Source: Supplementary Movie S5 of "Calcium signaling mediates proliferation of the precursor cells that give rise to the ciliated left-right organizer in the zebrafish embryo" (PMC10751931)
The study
The authors study dorsal forerunner cells (DFCs), the precursors of Kupffer's vesicle, the ciliated left-right organizer of the zebrafish embryo. They treat embryos with small molecules, including inhibitors of the calcium pump SERCA, and examine the DFCs.

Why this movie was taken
It is the vehicle control for the SERCA inhibitor movies. A live Tg(act2b:GCaMP6f); Tg(sox17:EGFP-caax) embryo was treated with 1% DMSO for 60 min from 60% epiboly and imaged at 70% epiboly by spinning disk confocal microscopy. GCaMP6f, a calcium sensor that brightens when calcium rises, is expressed ubiquitously; membrane EGFP marks DFCs. Both appear in one cyan hot intensity scale (black to blue to white, bar 0-255). Single panel; each frame is a maximum projection through the whole DFC cluster, so cells at different depths overlap. Frames are about 15 s apart; the clock (h:min:s.ms) runs from 0 to 10 min. Scale bar 10 µm.

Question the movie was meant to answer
What does the calcium signal do over time in DFCs and surrounding cells of a vehicle-treated embryo?

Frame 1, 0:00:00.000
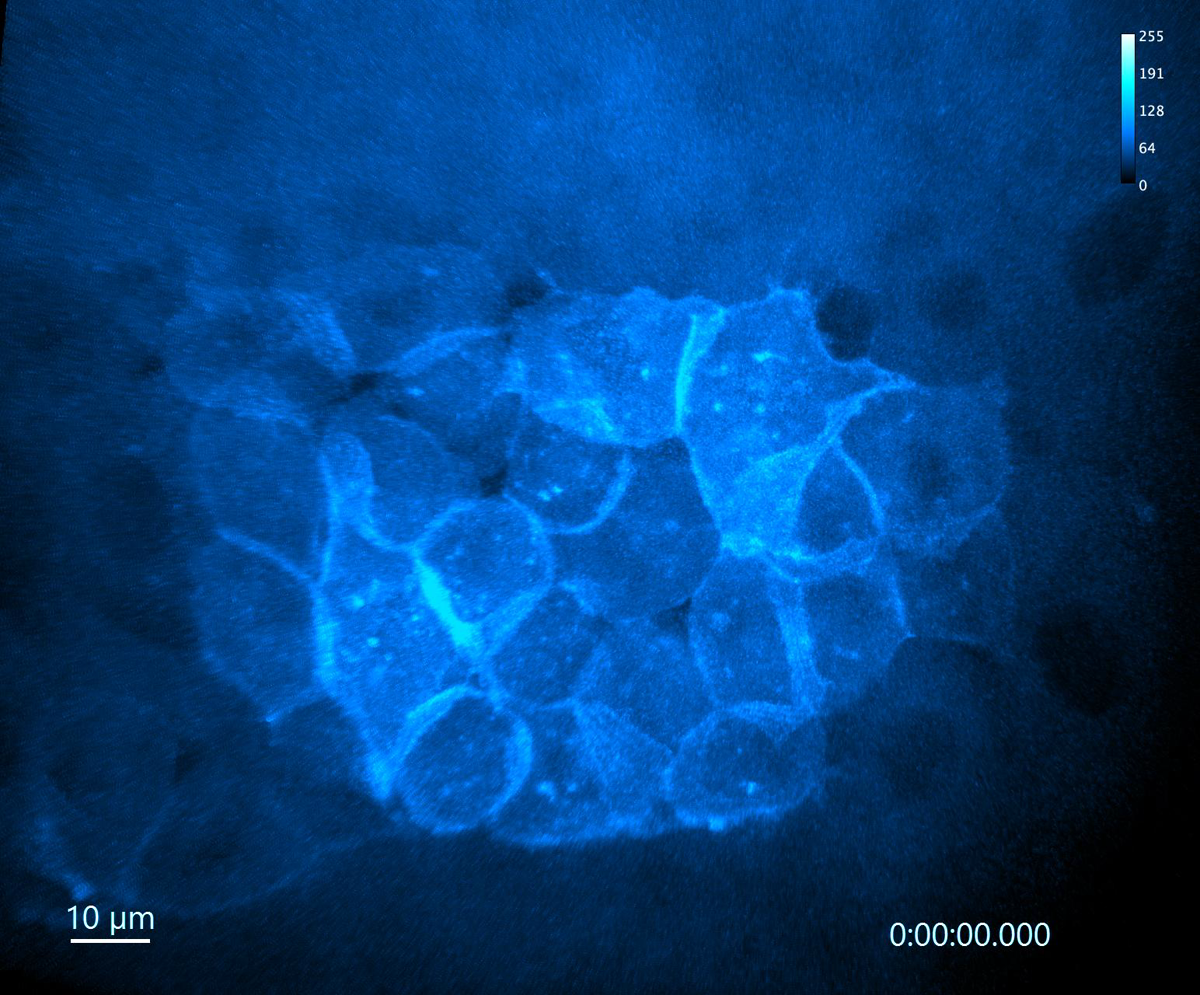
Dorsal forerunner cells (DFCs) are a group of roughly two dozen cells that, as known from other work, travel toward the vegetal pole ahead of the dorsal blastoderm margin, between the enveloping layer and the yolk, and later build Kupffer's vesicle. Like other cells they keep cytosolic calcium low: SERCA pumps it into the endoplasmic reticulum and plasma-membrane transporters expel it, so release or entry through channels can produce brief spikes. This vehicle-treated embryo, with SERCA uninhibited, shows how often such spikes arise normally, the baseline for judging pump inhibition.

At the start the DFCs form a cohesive cluster of tightly apposed cells outlined by membrane EGFP, with only small gaps between some of them. No cell is filled with the near-saturating signal expected of a strong calcium transient, so the cluster appears to be near rest. The brightest streaks follow cell-cell contacts and are probably EGFP in stacked or overlapping membranes; the intracellular puncta are probably EGFP-bearing vesicles. A few DFCs have a moderately brighter interior, but EGFP level, overlap or slightly raised calcium could each explain this, since both reporters share one channel. The diffuse signal beyond the cluster, stronger on one side, is probably resting GCaMP6f in neighbouring blastoderm and enveloping-layer cells. Only changes over time will separate calcium from EGFP.

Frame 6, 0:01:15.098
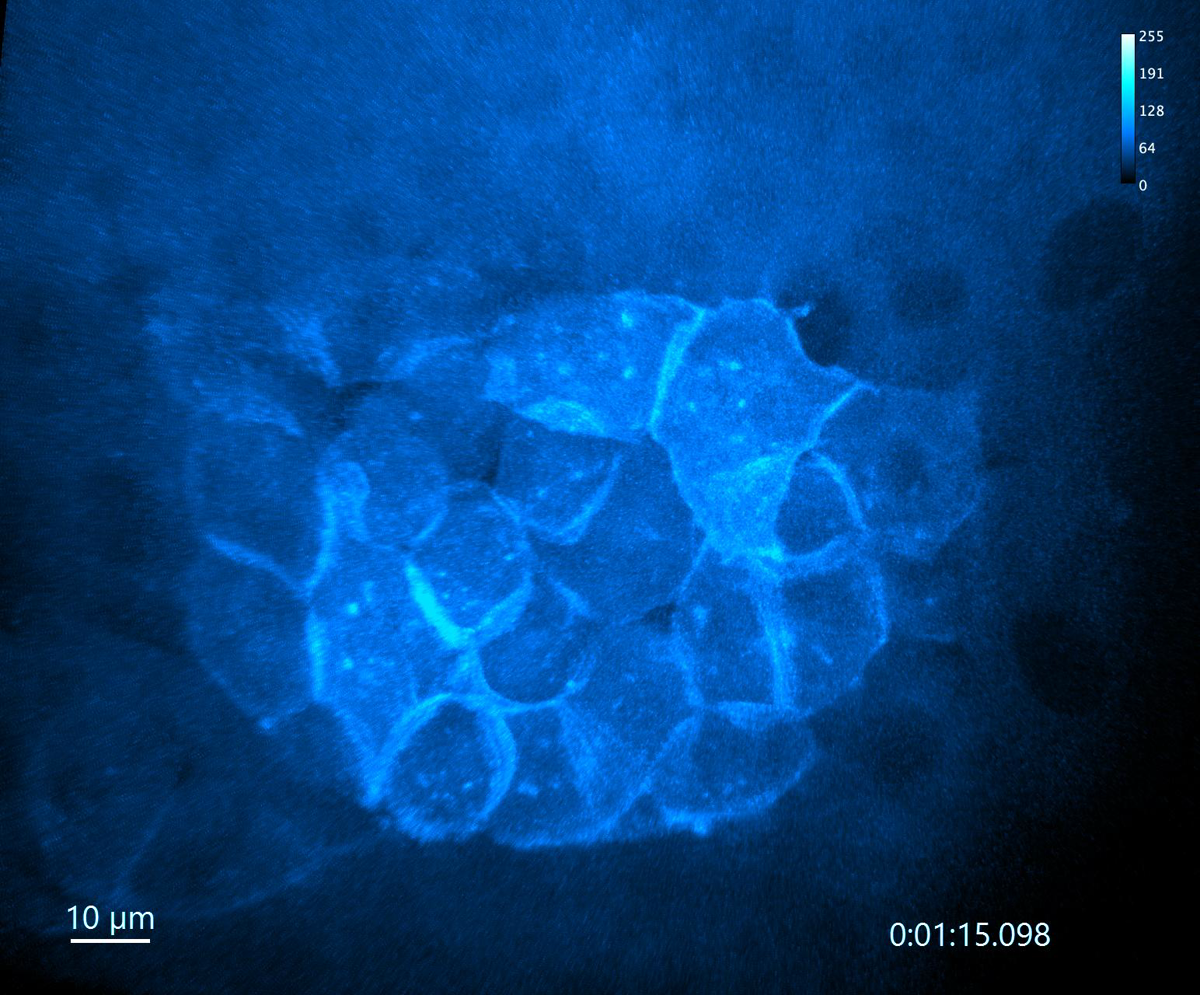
The DFCs keep cytosolic calcium near rest through this first 75 seconds while actively reshaping. No DFC or neighbouring cell flashes, and the diffuse GCaMP6f signal around the cluster stays steady, so with SERCA working, release and entry are apparently balanced by clearance. Transients shorter than the 15 s sampling interval could still be missed. The same few DFCs remain moderately brighter throughout, which makes a passing calcium rise unlikely and favours higher EGFP or cell overlap, although a sustained calcium difference is not excluded.

The cell contacts, by contrast, are dynamic. A gap between central DFCs widens for about 45–60 s and then narrows, while a rounded DFC beside it becomes angular. Membrane sheets from adjacent cells slide over one another, changing the overlap, yet the cluster stays together. This probably reflects actomyosin-driven protrusion and contact remodelling, apparently without a large calcium spike in the cells involved.

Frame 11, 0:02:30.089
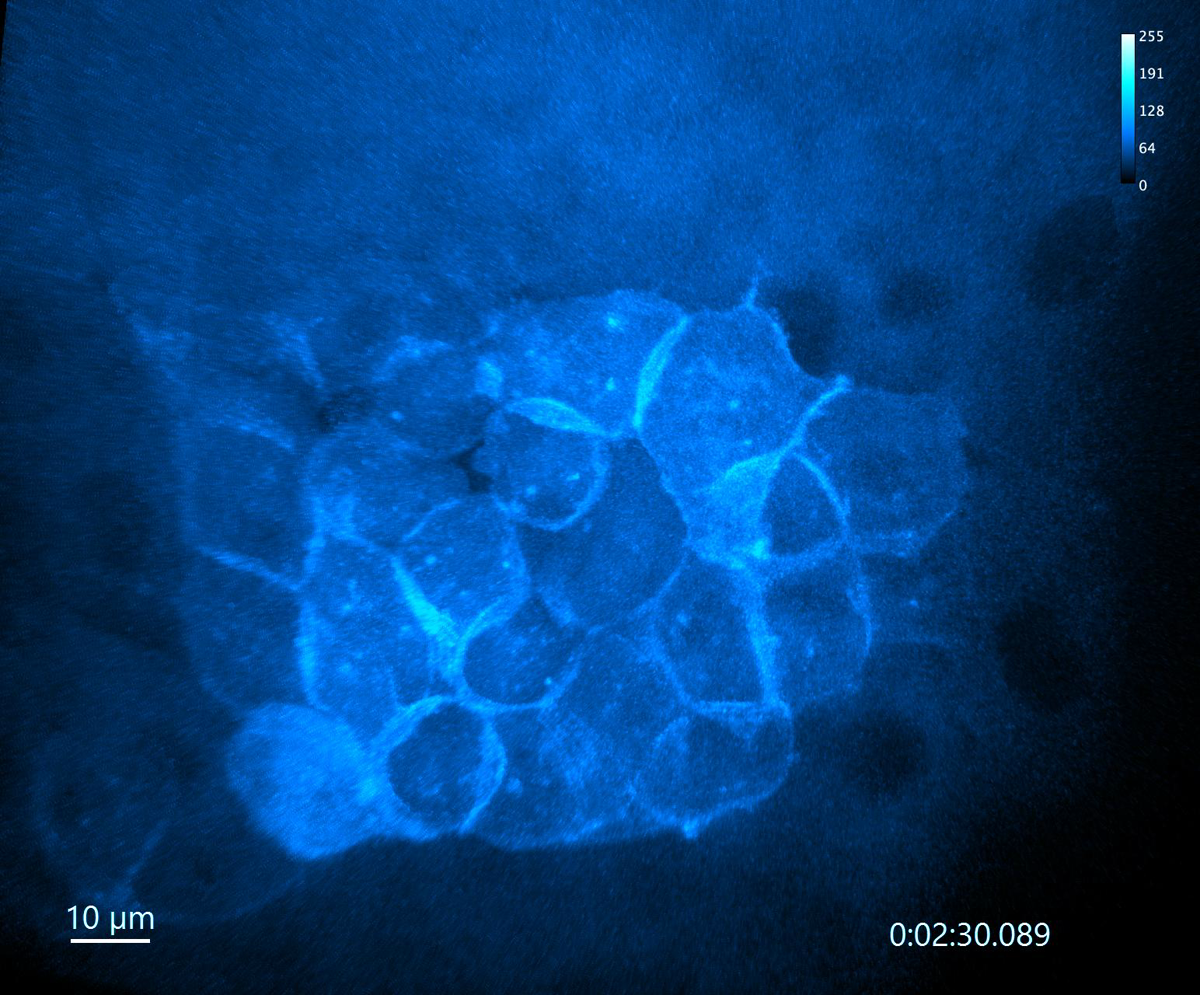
Cells at the dorsal forerunner cell (DFC) cluster begin to fire brief calcium transients. At 1:45 GCaMP6f signal fills a patch about 13 by 9 µm within one DFC's outline at the vegetal-side edge, about 50% above baseline, and is gone by 2:00. The same patch rises more weakly at 2:15, and fainter glows cross neighbouring DFCs on that flank at 1:30 and 2:15. A DFC may have fired, but a flat enveloping-layer cell showing through the dimmest part of the projection could look the same.

A stronger rise follows at the opposite corner: a cell about 20 µm across was dim through 2:15 and brightened throughout its body by 2:30. That is too fast for new EGFP and fills the cell rather than outlining it, which points to GCaMP6f. The source is probably ER release, entry from outside, or both. The adjoining DFCs did not brighten, so there is no sign of spread. The cell lacks a distinct EGFP outline and could be a weakly labelled DFC or a neighbour overlapping the cluster.

Meanwhile, the central gap opened again until about 1:45 and then shrank, and the angular DFC beside it rounded up, without a visible calcium rise in those cells.

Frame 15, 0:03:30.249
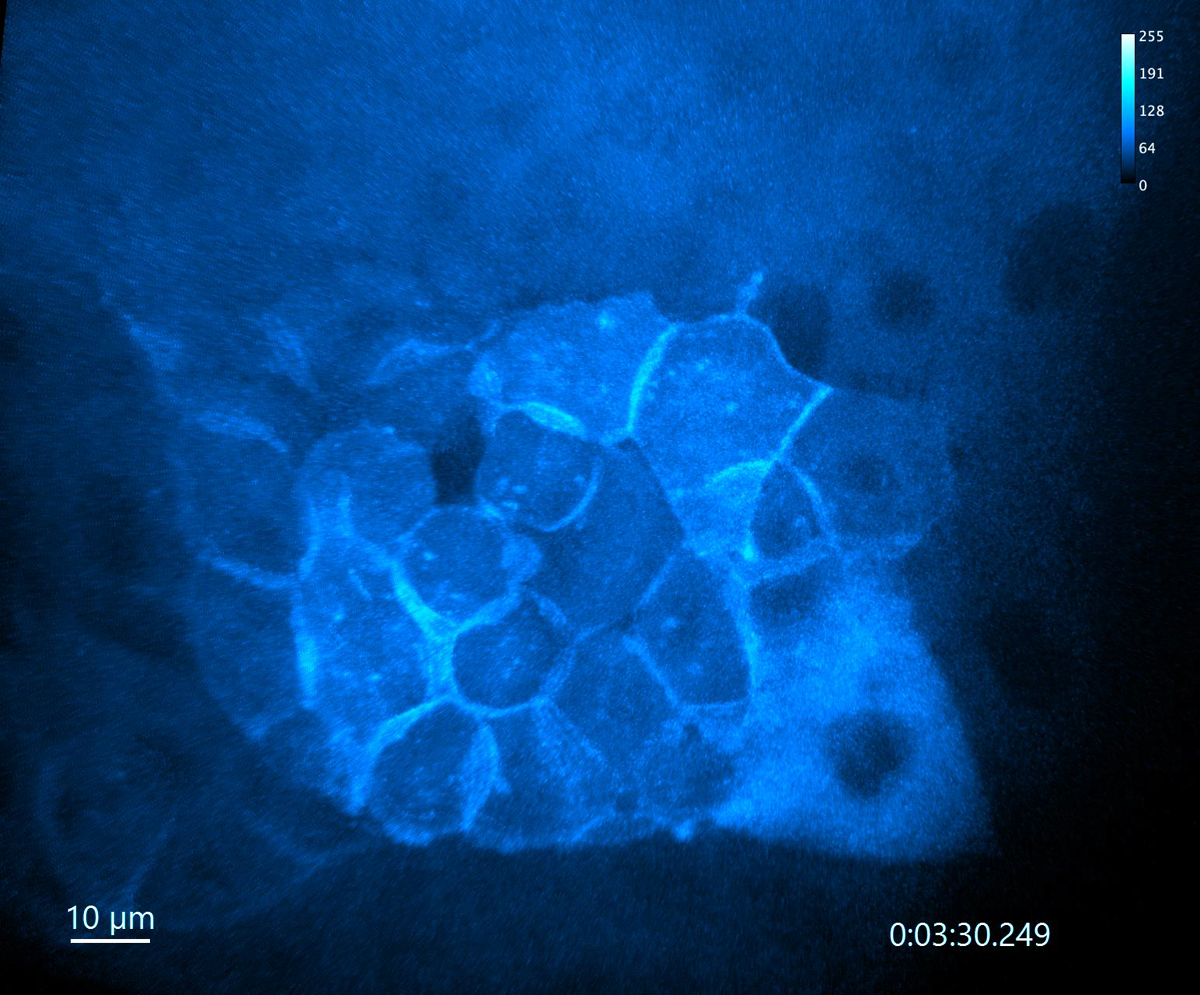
The cell that flared at 2:30 has recovered, and a larger one has now fired. The first was back to baseline by 2:45, so it cleared its calcium within one interval, consistent with working SERCA and plasma-membrane export. Apart from a faint, elongated glow over the central DFCs at 3:00, the next frames were quiet. Then a cell at the opposite side of the cluster filled with GCaMP6f signal between 3:15 and 3:30. No cell between the two brightened, which argues against a wave and favours independent firing. A small patch where the 2:30 cell lies rises weakly at the same moment, so that cell may be firing again.

The larger cell is probably not a DFC: it is broad (about 35 µm) and polygonal, lacks an EGFP outline, and extends over or under the cluster's edge, all fitting a flat enveloping-layer cell. Its dark centre, visible before the flash, is probably its nucleus, which holds less GCaMP6f signal than the cytoplasm. DFCs overlapped by it look brighter, but projection alone could explain that.

The remaining DFCs stay near rest while the central gap widens again and the DFC beside it rounds up.

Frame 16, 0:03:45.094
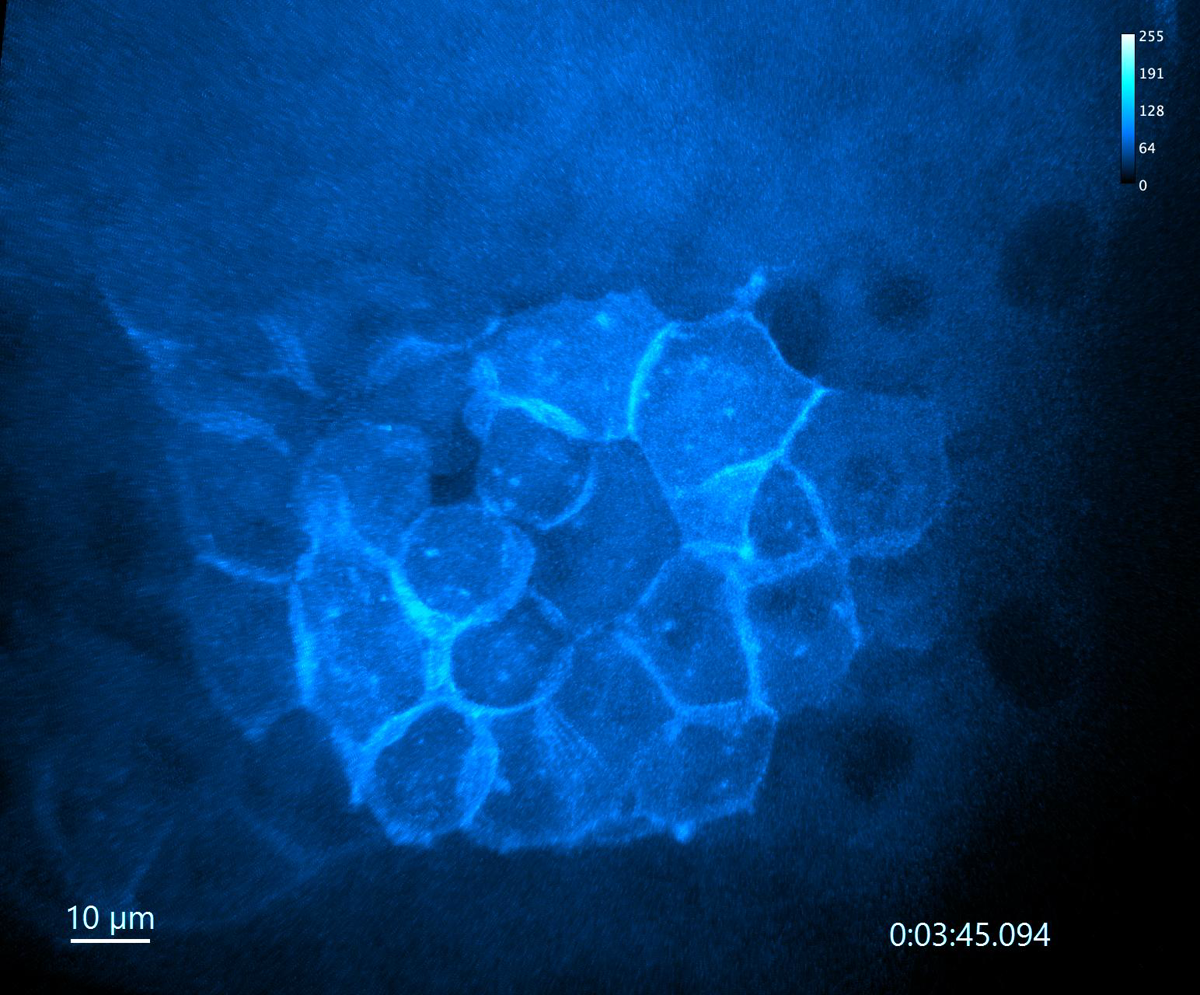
The large cell beside the cluster has already cleared its calcium: its cytoplasm, filled with GCaMP6f signal at 3:30, is back to its dim resting level, with only the dark, probably nuclear, centre still discernible. As it was quiet at 3:15, the whole transient lasted less than 30 s, like the first one. GCaMP6f itself decays within about a second or so, so the drop reflects falling calcium, probably through SERCA reuptake and plasma-membrane export, although this control cannot separate their shares.

The DFCs it overlapped now show crisp EGFP outlines and dim interiors, which supports projection as the cause of their apparent brightening, though a brief simultaneous rise in them is not strictly excluded. No adjoining cell has fired, so the signal again shows no sign of spreading.

Among the resting DFCs, the small rounded bulge beside a central cell has merged into a smoother, broader edge, probably ongoing protrusive remodelling without a visible calcium rise.

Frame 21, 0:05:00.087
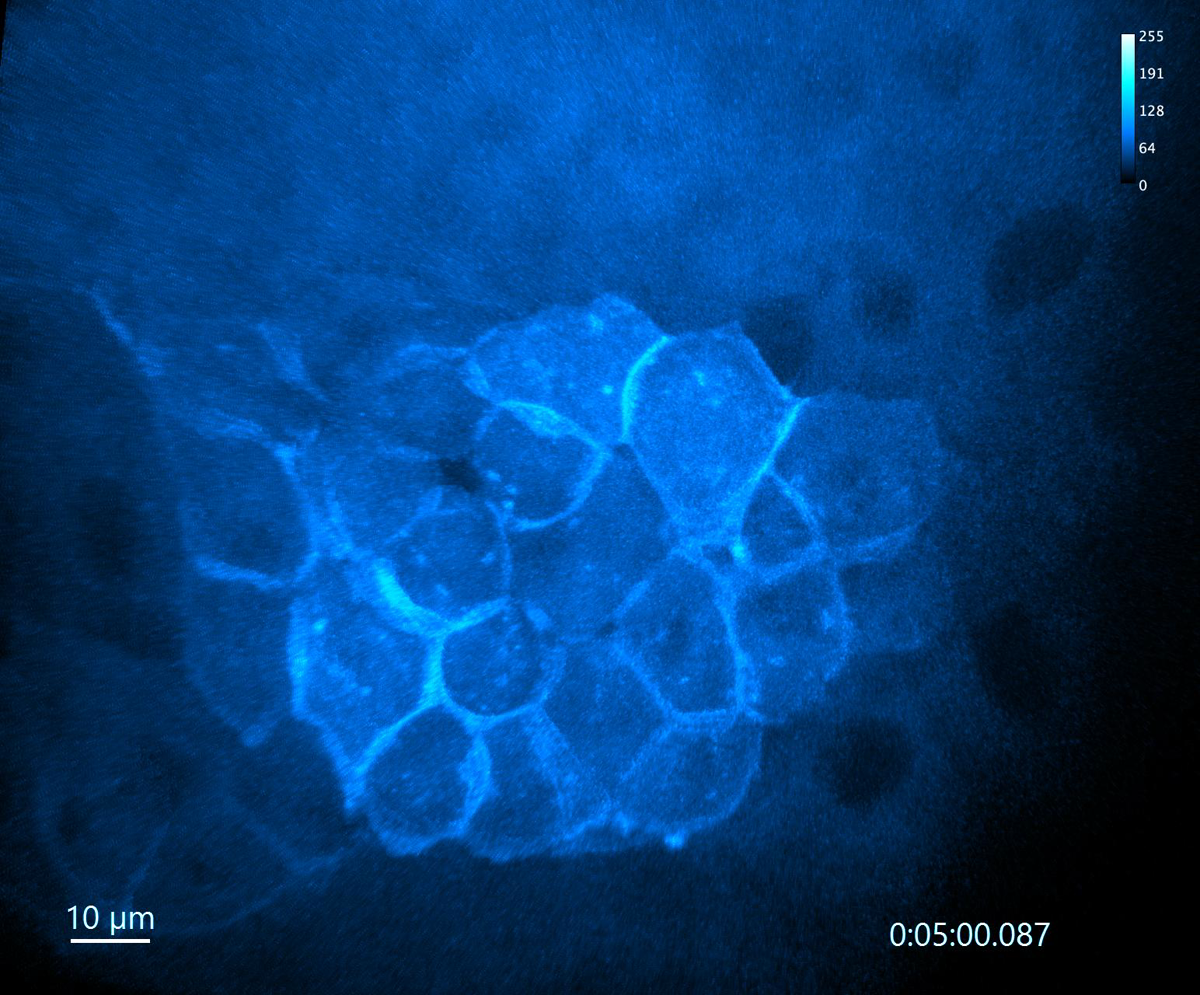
Another cell has fired and recovered, this time outside the DFC cluster. A compact cell, roughly 12 by 17 µm, near the blastoderm edge was at rest at 4:00, filled with GCaMP6f signal at 4:15 and was dim again by 4:30. Its rise and clearance again fit within 30 s, as expected with calcium pumps working. It shows no EGFP outline of its own and lies beyond the main cluster, so it is probably a marginal blastoderm cell, though a weakly labelled DFC is possible. No neighbour brightened before or after it. The three strongest transients so far, at 2:30, 3:30 and now 4:15, struck separate cells 45–60 s apart, which favours sporadic, independent firing, with none clearly assigned to a DFC.

The DFCs stay near rest while remodelling. The central gap remains open until about 4:30, then narrows as the cell below it becomes angular and thin membrane, probably a lamellar protrusion, extends toward the gap. Elsewhere, a tiny gap opens where several DFCs meet, so adhesion is probably being adjusted locally.

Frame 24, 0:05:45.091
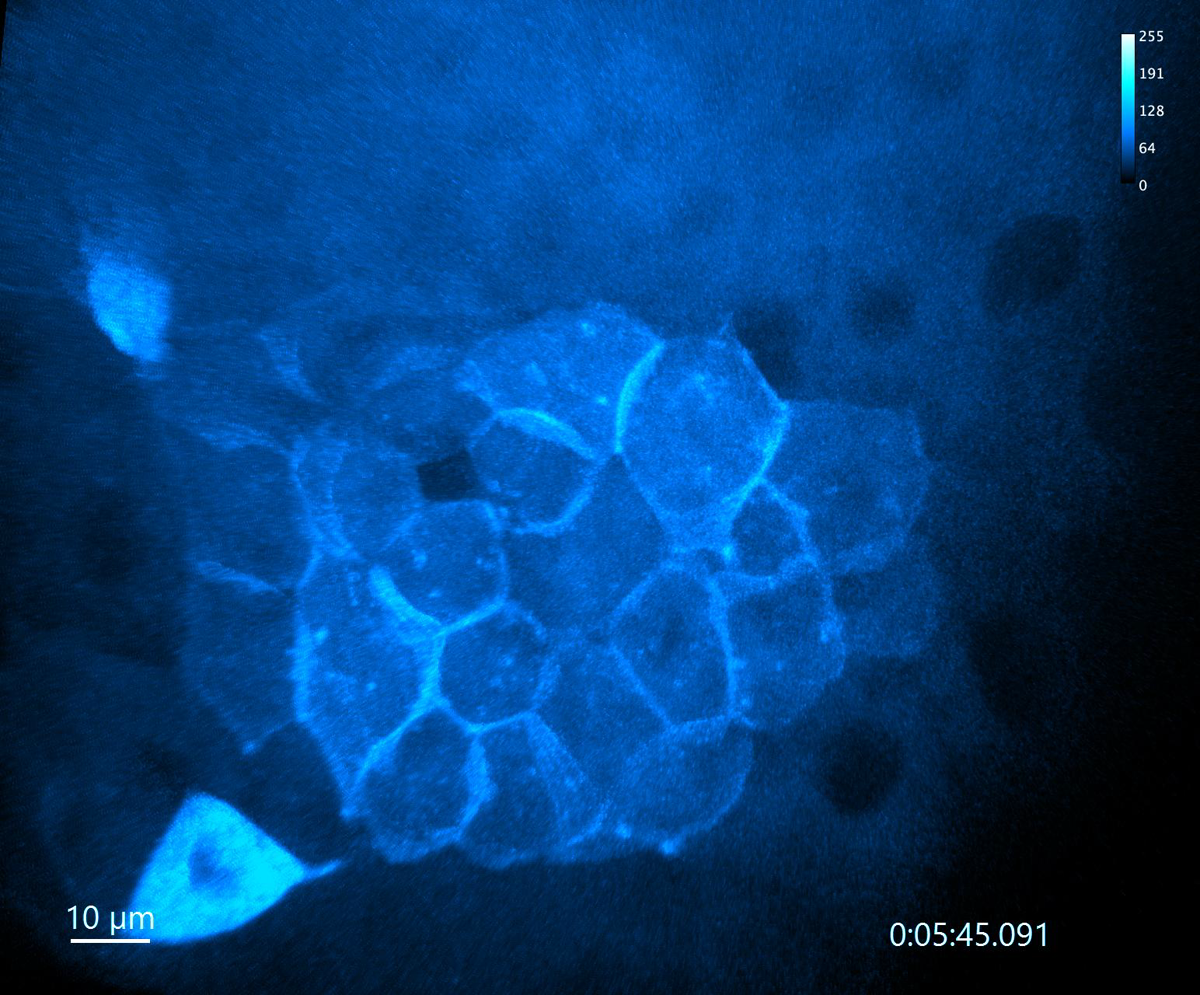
Two cells outside the main DFC cluster now have high cytosolic calcium at once, while the DFCs remain near rest. Beside the cluster, a tapered cell about 20 µm across was dim at 5:30 and is nearly saturated with GCaMP6f signal at 5:45. Its nucleus stays darker, and calcium also lights a thin process about 5 µm long pointing toward the DFCs. It could be an enveloping-layer cell or a weakly labelled outlying DFC.

Nearer the blastoderm edge, a smaller cell showed only a bright sliver at 5:30 and is filled by 5:45. Its calcium may have risen locally before spreading through the cell, or the rise may have begun partway through a z-stack. It resembles the cell that fired at 4:15, so repeat firing is possible.

The two cells lie about 70 µm apart with nothing bright between them, so coincidence is likelier than a wave, although a shared trigger is possible.

Within the cluster, the central gap reopens by 5:30 and the DFC below it keeps a straight edge, again without a visible calcium rise.

